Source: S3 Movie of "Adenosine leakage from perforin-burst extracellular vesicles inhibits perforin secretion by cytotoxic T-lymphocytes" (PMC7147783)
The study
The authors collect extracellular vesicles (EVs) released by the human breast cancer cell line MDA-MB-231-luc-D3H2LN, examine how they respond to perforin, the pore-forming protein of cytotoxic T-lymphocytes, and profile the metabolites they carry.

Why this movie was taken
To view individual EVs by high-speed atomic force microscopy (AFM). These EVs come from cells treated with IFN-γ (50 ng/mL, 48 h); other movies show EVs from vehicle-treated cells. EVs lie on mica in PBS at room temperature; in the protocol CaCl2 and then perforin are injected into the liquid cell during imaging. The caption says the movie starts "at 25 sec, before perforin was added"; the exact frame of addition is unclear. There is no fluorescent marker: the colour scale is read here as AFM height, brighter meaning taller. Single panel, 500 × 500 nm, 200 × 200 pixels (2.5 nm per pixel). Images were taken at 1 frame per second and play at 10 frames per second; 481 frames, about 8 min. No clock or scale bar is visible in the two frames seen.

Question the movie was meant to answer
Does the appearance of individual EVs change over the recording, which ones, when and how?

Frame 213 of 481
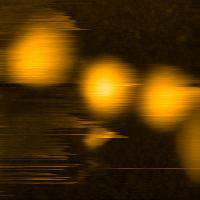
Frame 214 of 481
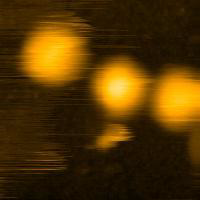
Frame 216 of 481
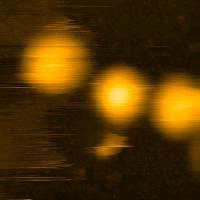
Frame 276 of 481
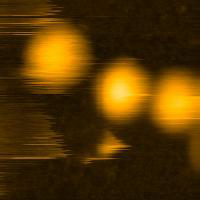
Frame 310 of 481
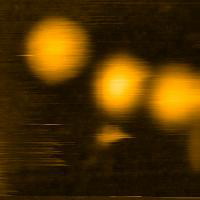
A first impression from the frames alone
The height loss is too slow to be simple drainage through an open perforin pore. Seen in frames: the vesicle takes minutes to sink and pauses on a plateau of about 130 s, still domed. Established knowledge: a sac of this size has so little volume that small solutes and water should cross an open pore of 10-20 nm in far less than a second. Inference: if a pore formed, flow through it cannot set this pace. Slow adhesion spreading, trapped macromolecular cargo holding the dome up, transient or incomplete pores, or cumulative tip compression would have to limit it. A vesicle could therefore be perforated and emptied of metabolites while still looking domed, so shape would be a poor readout of leakage.

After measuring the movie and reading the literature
Vesicle sinks slowly, but so do unperforated ones
One tumour vesicle sank in slow steps over about four and a half minutes before bursting, too slowly for a lasting open pore to set the pace, but all three vesicles in the authors' one perforin-free control movie also sank without bursting, so slow sinking alone does not show perforation.

What is missing comes first. There is no perforin-free movie of IFN-γ vesicles, no pause in scanning, no marker of contents and no visible pore. The cause of the sinking is therefore inferred.

The sinking itself is seen, in one vesicle of three in this movie. It stands at about 72 nm until frame 185, falls to 62-63 nm by frame 213, rests for about 127 s, then sinks to about 48.5 nm by frame 446. The stated range stops just before the steepest part: 48 to 30 nm in eight seconds, a short rest and rupture from frame 466. Both neighbours under the same tip change by only 1-6%.

The premise about pace holds as an estimate. A lasting pore of 5 nm radius would exchange small solutes in under a millisecond, and a pressure below 1 Pa would drain the water. Such a pore cannot be the clock.

It does not follow that the vesicle was perforated and empty while domed. In S1, with calcium but no perforin, 3 of 3 vesicles sank, by 30, 13 and 14%, without bursting; profiles became lower and broader without loss of apparent volume. These are vehicle vesicles in one movie, so the comparison is imperfect. It does qualify the paper's statement that pre-rupture shrinkage was seen only in IFN-γ vesicles.

Several measurements cut against plain flattening. With perforin, only 3 of 9 vesicles sank by at least 13%, and in S2 neither did: one stayed at about 27 nm for three minutes, then burst. The main vesicle did not widen. Between frames 321-340 and 431-448 its apparent volume fell 19% with the left reference unchanged, and two S5 vesicles lost volume too. Slow, graded leakage therefore remains possible, although tip-dependent volume wandered by a similar amount before sinking began.

I judge the observation confirmed and the interpretation partly supported. Open-pore drainage as the clock is very unlikely; adhesion or tip flattening is my leading, unproven account of the first phase; early emptying is untested. The paper shows the shrinkage, but in the figures and passages I opened not its time course. Nearest outside work reports adhesion loading and occasional tip-caused height loss in breast-cell vesicles and deformation before rupture of adsorbed vesicles. What is new is the time course and the control's sinking. The deciding test is height-matched IFN-γ vesicles with and without perforin, scanning paused at intervals, with a small dye and a dextran inside.

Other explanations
(1) Transient or incomplete perforin pores leak slowly: about 30%. FOR: volume falls 19% after frame 340; S5 top-left loses height and volume (4.29e5 to 3.25e5 nm3) and left EV also loses volume (2.97e5 to 2.57e5), while S1 volumes do not fall; perforin prepores can grow stepwise into pores. AGAINST: 3 of 3 sink without perforin; S2 shows no slow sink; the authors could not see perforin polymerise.
(2) Perforated and emptied early, dome propped by macromolecular cargo: about 7%. FOR: compatible with a plateau. AGAINST: untested; unperforated EVs also stay domed while sinking.
(3) Display or gain artefact: about 3%. AGAINST: neighbours steady, Fig 1B shows the same loss.
(4) Lasting open-pore drainage sets the pace: under 2%, by the estimate only.
(5) Membrane drawn into adjoining debris: a few per cent; debris touches the EV from about frame 385, not separated.

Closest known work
Nearest: PMC7147783 (opened; source), same EV, shrink-then-burst reported. Left as new: the stepwise time course, the pace argument, and the measured sinking of 3 of 3 EVs in the perforin-free movie.
PMC8456224 (opened): nanoindentation of breast-cell small EVs; adhesion-induced osmotic pressure dominant; a few lose height and stiffness after penetration, suggested as rupture with solute release. Differs: no perforin, no continuous movie.
PMC2672037 (opened): adsorbed lipid vesicles deform and rupture over 10-60 min; notes tip-induced rupture. Differs: silicon, no single-vesicle movie.
PMC9456267 (opened): EVs wider on mica after long incubation, stretching proposed. Differs: hours, populations.
PMC8704153 (opened): perforin prepore-to-pore on flat bilayers; no vesicle deflation.
PMC7822188 (opened): EV biomechanics, no match in passages searched.
PMC12415194 (abstract only): graded versus all-or-none leakage by a peptide.

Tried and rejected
Display artefact: rejected, neighbours steady. First S1 tracking lost EVs after frame 153; redone. Single-sector radial volume showed almost no loss in step 1, whole-footprint watershed -9.5%; I claim only 'not resolved beyond the reference'. S1 volume conservation is approximate because widths change with imaging; left halves gave the same trend. S2 tested in the second round: no slow sinking, so the effect is not general (the left EV's values after its burst at frame 33 are not used). Searches found no direct perforin leakage kinetics on vesicles.

